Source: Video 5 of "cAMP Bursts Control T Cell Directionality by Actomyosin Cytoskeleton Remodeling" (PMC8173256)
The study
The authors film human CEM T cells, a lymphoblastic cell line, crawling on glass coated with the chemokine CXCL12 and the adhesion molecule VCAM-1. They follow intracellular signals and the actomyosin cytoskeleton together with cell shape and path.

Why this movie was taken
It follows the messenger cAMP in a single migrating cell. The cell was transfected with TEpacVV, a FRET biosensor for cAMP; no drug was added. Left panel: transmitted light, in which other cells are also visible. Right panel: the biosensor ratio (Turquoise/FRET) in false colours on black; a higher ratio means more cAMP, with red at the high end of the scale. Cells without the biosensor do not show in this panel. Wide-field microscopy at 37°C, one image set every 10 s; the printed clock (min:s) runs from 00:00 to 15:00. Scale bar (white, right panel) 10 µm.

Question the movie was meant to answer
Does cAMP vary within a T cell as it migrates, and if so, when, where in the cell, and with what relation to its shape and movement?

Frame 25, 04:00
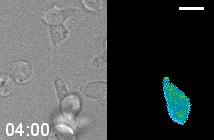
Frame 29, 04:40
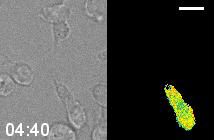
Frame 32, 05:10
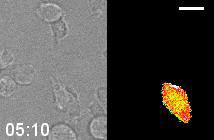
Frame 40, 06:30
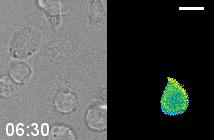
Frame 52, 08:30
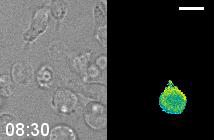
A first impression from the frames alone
Both strong pulses may start as a small cAMP focus near the leading end, although the front faces opposite ways. At 04:00-04:10 a small higher-ratio patch sits behind the front while the rest of the cell is still low to moderate; about 30 s later most of the cell is high. At 12:20-12:50 the tip reads higher, and at 13:10-13:40 the rise spreads and the former front stays highest. The suspected fixed bias favours one side of the cell, yet the first patch lies at the opposite, usually low-reading end, so misalignment alone explains the first focus poorly. Inference: the front could be the initiation site of a regenerative cAMP event. Caveats: an out-of-focus object overlies the first patch, and thin cytoplasm affects both.

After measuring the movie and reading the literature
Front-first cAMP: paper's claim, weak in this cell
The source paper already says that cAMP bursts in crawling T cells start at the front, but in this cell neither of the two strong pulses shows a secure front-before-back start: one rises everywhere at once and the other rises at both ends before the middle.

The tests that a front trigger most needs cannot be run on this movie: channel registration, a cAMP-insensitive sensor, a volume control and faster sampling. The test that can be run, timing along the cell, goes against the first reader's claim for this cell. A secure front-before-back start appears in 0 of 2 strong pulses.

The first pulse does have a small patch in the leading third at 04:10, larger than any in frames 1-24; at 04:00 it is within that earlier range. The drifting body does not explain it, since it has left by 04:10 and gives no biosensor signal. But the patch is not an origin. Front and back differ by at most about a quarter of a frame, at 20% and at 50% of the rise, however much rim is removed. During the rise the rear reads slightly higher.

In the last pulse the leading tip passes half its rise 13-15 s before the centre. The rear does so too, by 6-11 s. Tip before rear is under one frame, and shrinks from 0.92 to 0.30 frame as the rim is removed. The same top end reads at least as high when no front-led pulse follows (frames 42-49), so the early 'focus' is largely a standing feature. Early ends and a late middle fit thin cytoplasm around a thick, probably nuclear, centre. That is inference, and the first pulse, with little centre lag, does not add to it.

Other movies are kinder to the front. In Movie 7 the lamellipodial end leads the far end by about 20 s, for every rim setting, which also shows that the timing method finds a front lead when there is one. In Movie 6 the front leads in 3 of 5 cycles at half rise but in only 2 of 5 at 30%; its front excess follows the front when the cell turns. This corrects my earlier fixed-side reading.

The source paper makes the front-first claim in its abstract, and illustrates it with the last pulse of this very movie in Figure 3B. Figures 3C, 3F and 5A support it in many cells. Leading-edge PKA activity is known in other cells. The Word supplement was read but its images could not be shown.

So the idea is the paper's own. What is left is a caution about one example cell: its strongest pulse shows no front lead, and its illustrated pulse is nearly two-ended. The mechanism is untested; I claim nothing beyond these two pulses.

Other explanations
1. True front initiation, as the paper states. For: pulse 3 tip-before-centre 13-15 s; Movie 7 (1 of 1); Movie 6 3 of 5 at 50%; paper's 36 retraction events, front/back 1.30. Against: pulse 1 none; pulse 3 front-back lead under one frame and not robust; Movie 6 only 2 of 5 at 30%. As a tendency of such cells about 65%; for both pulses here about 5%.
2. Fixed channel offset or background error. For: top end high at frames 42-49; bluish lower-left rim. Against: in Movie 6 the front excess changes sign when the front turns (this corrects my earlier rim-included reading of), and the Movie 7 lead survives rim removal. About 50% as a contributor to the 12:20-12:50 reading only.
3. Floating body makes the first patch. For: it overlaps the front at 04:00 in transmitted light. Against: it has moved about 9 µm off by 04:10 while the patch is stronger, and has no biosensor signal. 10%.
4. Regenerative wave from the front. No test possible here; the rear leading the centre speaks against a simple sweep. About 5%.

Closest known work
PMC8173256 (opened): nearest; same cell, same pulses, same front-first claim with many-cell statistics. What is left as new is only that this cell's strongest pulse has no front lead and that the illustrated pulse also rises early at the rear. PMC9361040 (opened): review; leading-edge PKA activity gradients, and cAMP gradients citing Lim 2008 (not opened); mostly membrane-targeted sensors and protrusion, not whole-cell bursts. PMC3197526 (opened): PKA activity at the leading edge of SKOV-3 cancer cells; kinase rather than cAMP.

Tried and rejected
My first draft called pulse 3 front-first and said that Movie 6 led from one fixed side. Rim removal overturned both: front-before-back in pulse 3 fell from 0.92 to 0.30 frame, and the Movie 6 front excess follows the front. Nominal z values in a check rejected (codec smoothing). Middle pulse unorderable. Removing 3 px also trims the tip itself, so it weakens the test for a very small tip source. Bootstrap SDs cover pixel noise only, not choice of axis or display. Could not run: raw-channel registration, dead sensor, faster sampling.

